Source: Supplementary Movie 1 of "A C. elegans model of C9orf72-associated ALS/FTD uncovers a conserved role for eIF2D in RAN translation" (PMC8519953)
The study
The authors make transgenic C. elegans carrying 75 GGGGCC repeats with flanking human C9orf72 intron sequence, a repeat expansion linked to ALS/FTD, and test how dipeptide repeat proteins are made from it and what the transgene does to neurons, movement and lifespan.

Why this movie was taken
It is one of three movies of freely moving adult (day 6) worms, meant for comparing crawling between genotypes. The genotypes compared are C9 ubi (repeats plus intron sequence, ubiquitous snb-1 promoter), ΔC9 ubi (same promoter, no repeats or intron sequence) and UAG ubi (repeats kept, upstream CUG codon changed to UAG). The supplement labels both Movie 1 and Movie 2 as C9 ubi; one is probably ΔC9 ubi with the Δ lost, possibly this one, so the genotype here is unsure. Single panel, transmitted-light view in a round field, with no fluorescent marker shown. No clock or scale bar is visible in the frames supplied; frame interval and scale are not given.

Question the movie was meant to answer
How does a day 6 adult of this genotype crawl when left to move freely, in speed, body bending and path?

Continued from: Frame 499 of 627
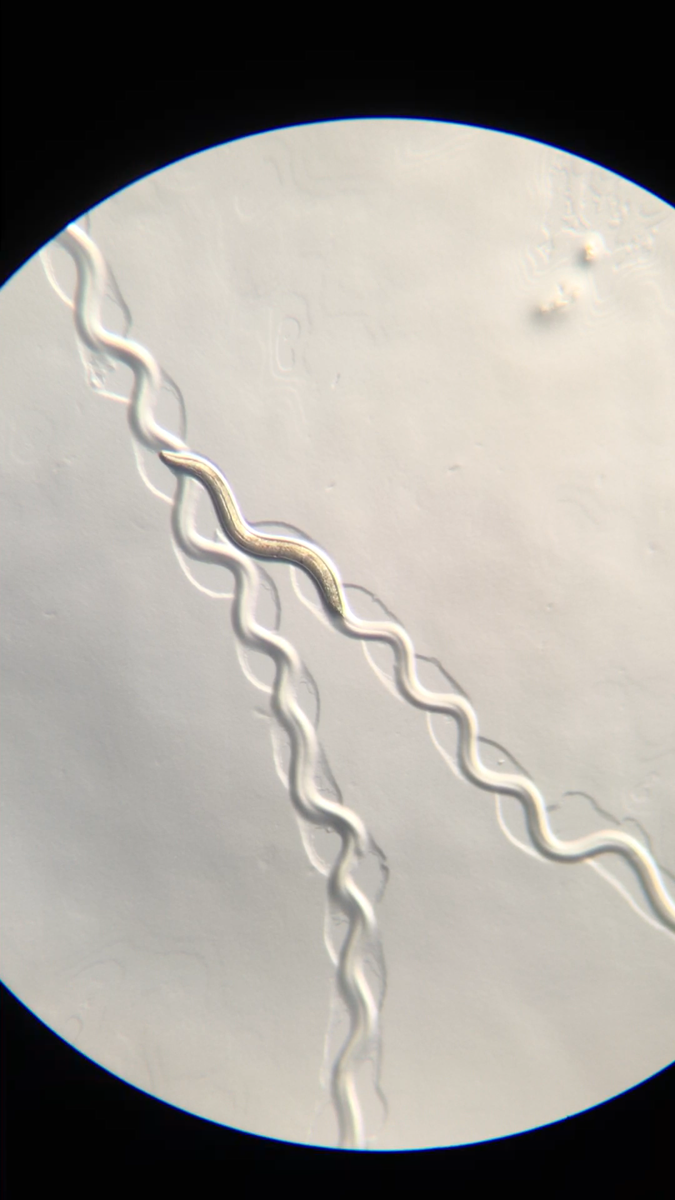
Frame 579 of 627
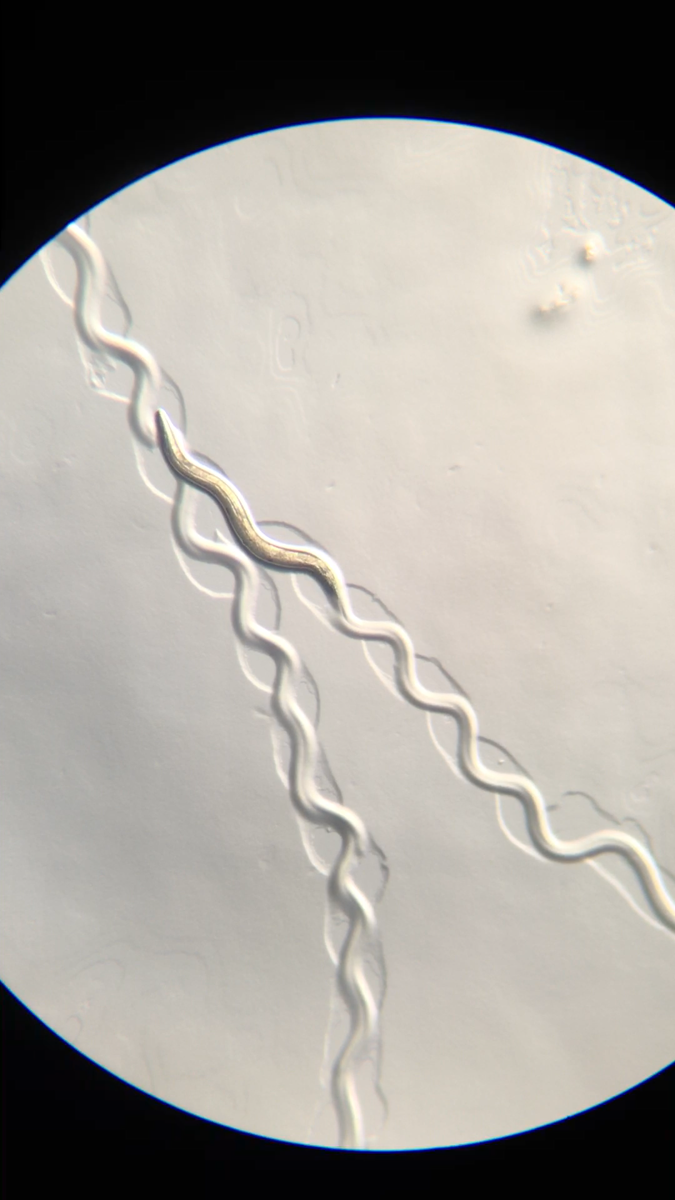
The worm keeps swinging its head but loses most of its forward progress, as its body wave slows. Over a longer interval than usual the tail exposes only about a tenth of a body length of new groove, and almost none by the end, against about a fifth before. The nose moves ahead only a little, largely because the front half uncurls and straightens.

The head makes one half-swing to the opposite side, shallower than before and with the familiar mid-swing return of the tip, and ends pointing along the older groove instead of continuing across it. Head motor neurons are therefore probably still alternating. Behind them, bends travel tailward at roughly half their earlier rate, and slowest near the tail. They still drift rearward on the agar about as much as in earlier strokes, so slip takes a larger share of a weaker wave: the rim outside the mid-body bend widens, and a sharper bend forms just ahead of the tail.

A slower wave points to reduced forward drive more than to lost grip alone. Nose contact with the older groove could have prompted it, or a spontaneous dip in command activity; the movie does not separate these. One slowdown at a track crossing is poor evidence for a repeat-related defect.

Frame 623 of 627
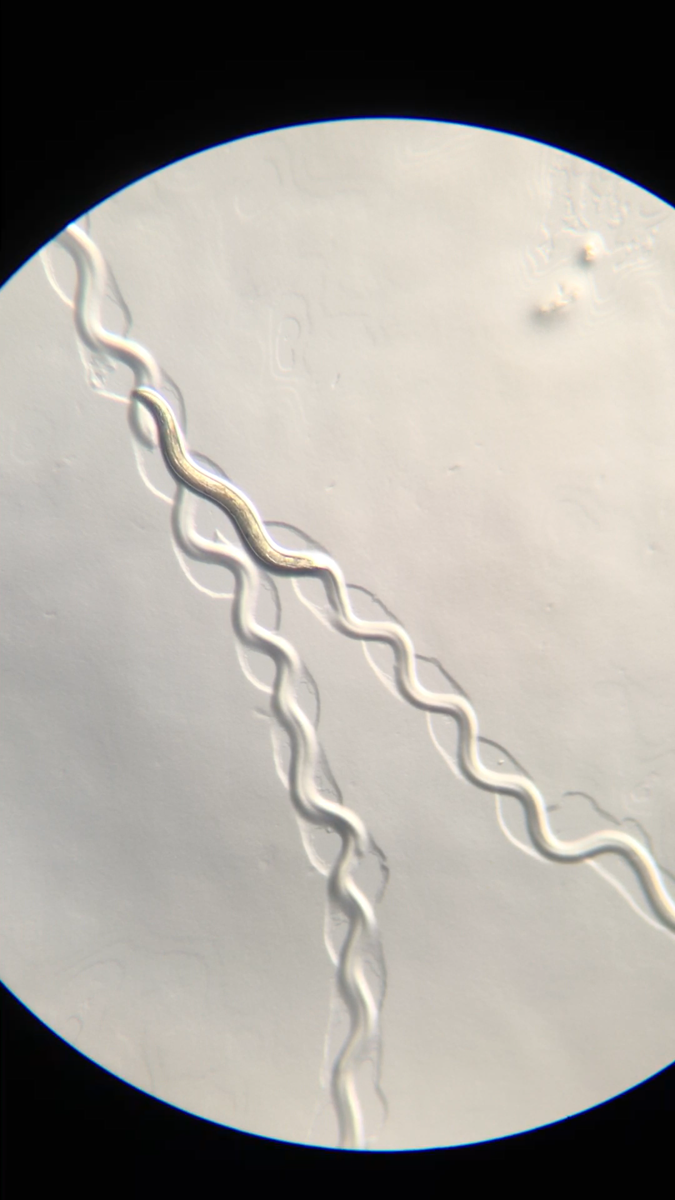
The worm recovers its forward progress, so the slowdown at the track crossing was brief. Its bends travel tailward faster again, close to but not fully at their earlier rate. The tail slides around the sharp bend that had formed just ahead of it and leaves it behind as empty groove, gaining about a seventh of a body length in a shorter interval. The mid-body bends still creep rearward a little, so some slip continues, but the wave again outpaces it and probably converts muscle contraction into thrust. The nose advances at about the same pace while the head curls.

The head makes another half-swing, hooking to the opposite side, straightening, then hooking more sharply into the older groove. This repeats the familiar mid-swing return; whether the worm will follow that groove is not shown.

Recovery without reversal favours a brief dip in forward drive over failing motor output. Across the movie, this day 6 adult crawls persistently with alternating bends reaching the tail. Without a time scale or known genotype, neither normal speed nor absence of a repeat effect can be claimed.

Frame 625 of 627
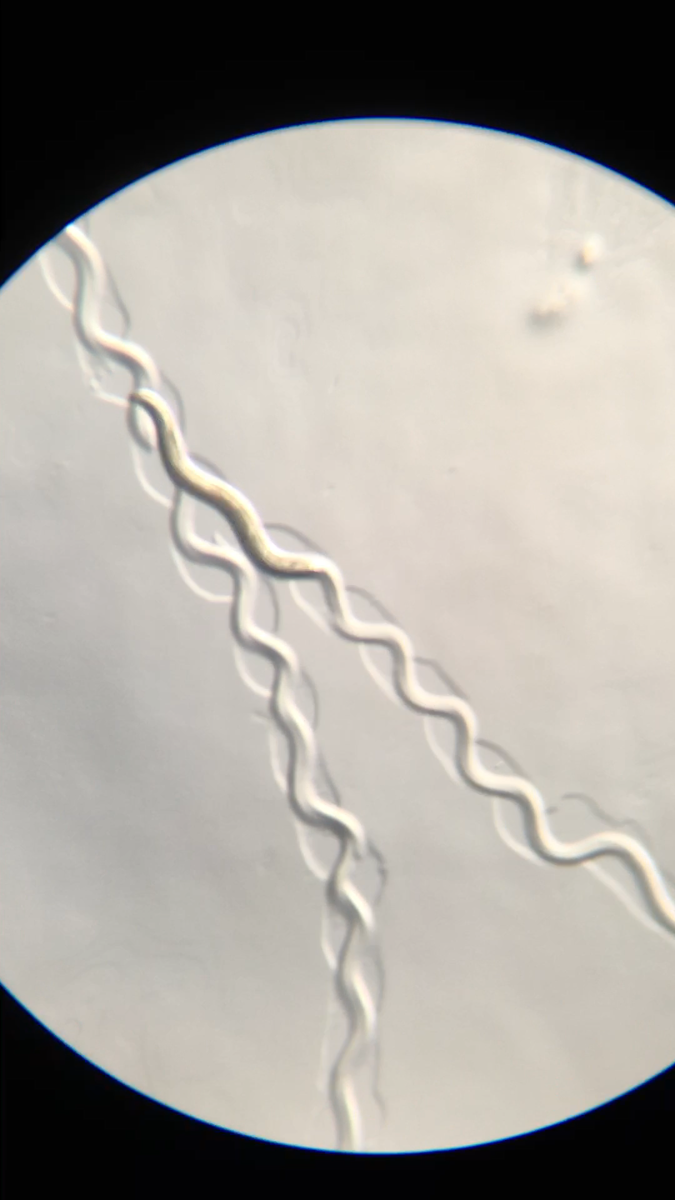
The worm's posture hardly changes over these two frames: the nose stays hooked at the older groove, the body bends keep their places relative to the tracks, and the tail tip sits at the same point in its own track. This is expected, because each half-swing of the head has taken roughly sixty frames, so two frames are only a small fraction of a stroke. The stillness is therefore not evidence of a pause, a loss of muscle drive or a change in the forward command circuit.

The body's internal texture fades because focus is lost, not because the tissue changes, and any very small nose movement would be hidden by it. The interval adds nothing on genotype, or on whether the worm will go on to follow the older groove.

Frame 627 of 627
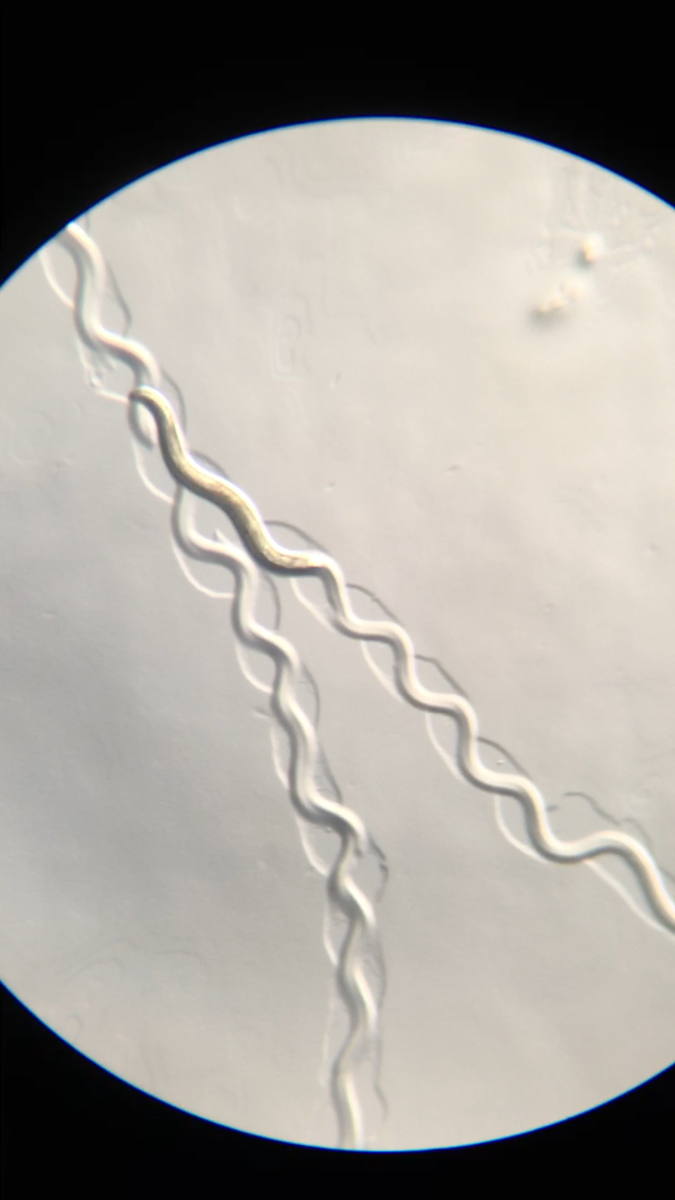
The worm edges its nose slightly further into the hook at the older groove over these last two frames, while its bends keep the same places relative to the tracks and its tail stays at the same point in its own groove. With a half-swing taking roughly sixty frames, a small deepening of the hook is all that could be expected, so head motor drive is probably continuing and there is no sign of a pause.

The outline sharpens a little but most internal texture is still lost to focus, as it is in the surrounding agar, so the fading is optical and not a tissue change.

The movie therefore ends in mid-stroke: the worm's choice between following the older groove and crossing it stays unseen. The even, alternating waves of the track behind the tail are consistent with sustained, coordinated crawling, but they do not give a speed or identify the genotype.

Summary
The worm crawls forward throughout: its head bends to alternate sides and each bend passes tailward along the body. In known circuitry, cholinergic excitation on one side and GABAergic inhibition on the other alternate body-wall muscle contraction, stretch feedback helps bends spread, and command interneurons keep the worm going forward. From frame 1 to about 499 a full undulation takes about 122 frames, so the head completes a half-swing roughly every 60 frames and the worm gains about a fifth of a body length each time. At frames 383–437 its nose reaches an older track, and by 499 it crosses the main groove without reversing. Between 499 and 579 head swings continue, but the body wave slows to about half its rate and forward progress nearly stops; both largely recover by 623. Frames 623–627 are too brief to show another stroke. The whole movie covers slightly under two body lengths.

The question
The movie answers this partly. The path is nearly straight until the worm meets the older track (frames 1–437). Bending is deep, alternating and reaches the tail, as the even groove behind it shows (frames 151, 383, 627). There is no reversal, paralysis or one-sided bending; progress falters only between 499 and 579. Speed is known only relative to the worm: a little over a third of a body length, in a straight line, per full undulation.

The companion movies help. The UAG ubi worm of Movie 3 crawls in the same way and at nearly the same pace per frame. The worm of Movie 2, which bears the same C9 ubi label as this one, swings and coils its head and neck while its rear stays almost in place. This worm therefore resembles UAG ubi much more than Movie 2, which fits this being the mislabelled ΔC9 ubi movie. That is an inference: there is one worm per movie, frame rate and magnification are assumed equal, and Movie 2 was filmed on a far rougher, heavily tracked surface. Good coordination alone neither excludes a repeat effect nor identifies a control.

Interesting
1. The worm loses about a fifth of its stroke to slip: bends drift rearward on the agar as the body passes, so waves on the body are longer than those in its track (about 63 against 49 pixels per half-wave, frames 130–499). Similar rims beside the older track and beside the UAG ubi worm favour the surface over genotype. I am fairly sure of the slip, less of its cause. Compare wave speed with forward speed across genotypes on agar of controlled wetness.

2. The nose briefly unbends and hooks again during nearly every half-swing while the neck barely follows (frames 53–61, 109–117, 181–193, 223–241, 309–321, 353–367, 415–431, 467–489). In other work SMD motor neurons drive fast head-casts that begin only at restricted phases of the body undulation (PMC7014571), and this regularity would fit such nesting; finer nose foraging or unsteady head drive remain possible. Confidence is moderate. Track head angle at a known frame rate, with calcium imaging of SMD neurons.

3. Progress nearly stops after the worm crosses the older groove (499–579), then recovers. Because the wave itself slows while its rearward drift on the agar does not increase, reduced forward drive fits better than lost grip alone; a touch- or odour-triggered slowing could explain it, as could chance. Confidence in cause is low, from one event. Compare crossings of worm tracks with clean moulded grooves, in wild-type and touch-defective worms.

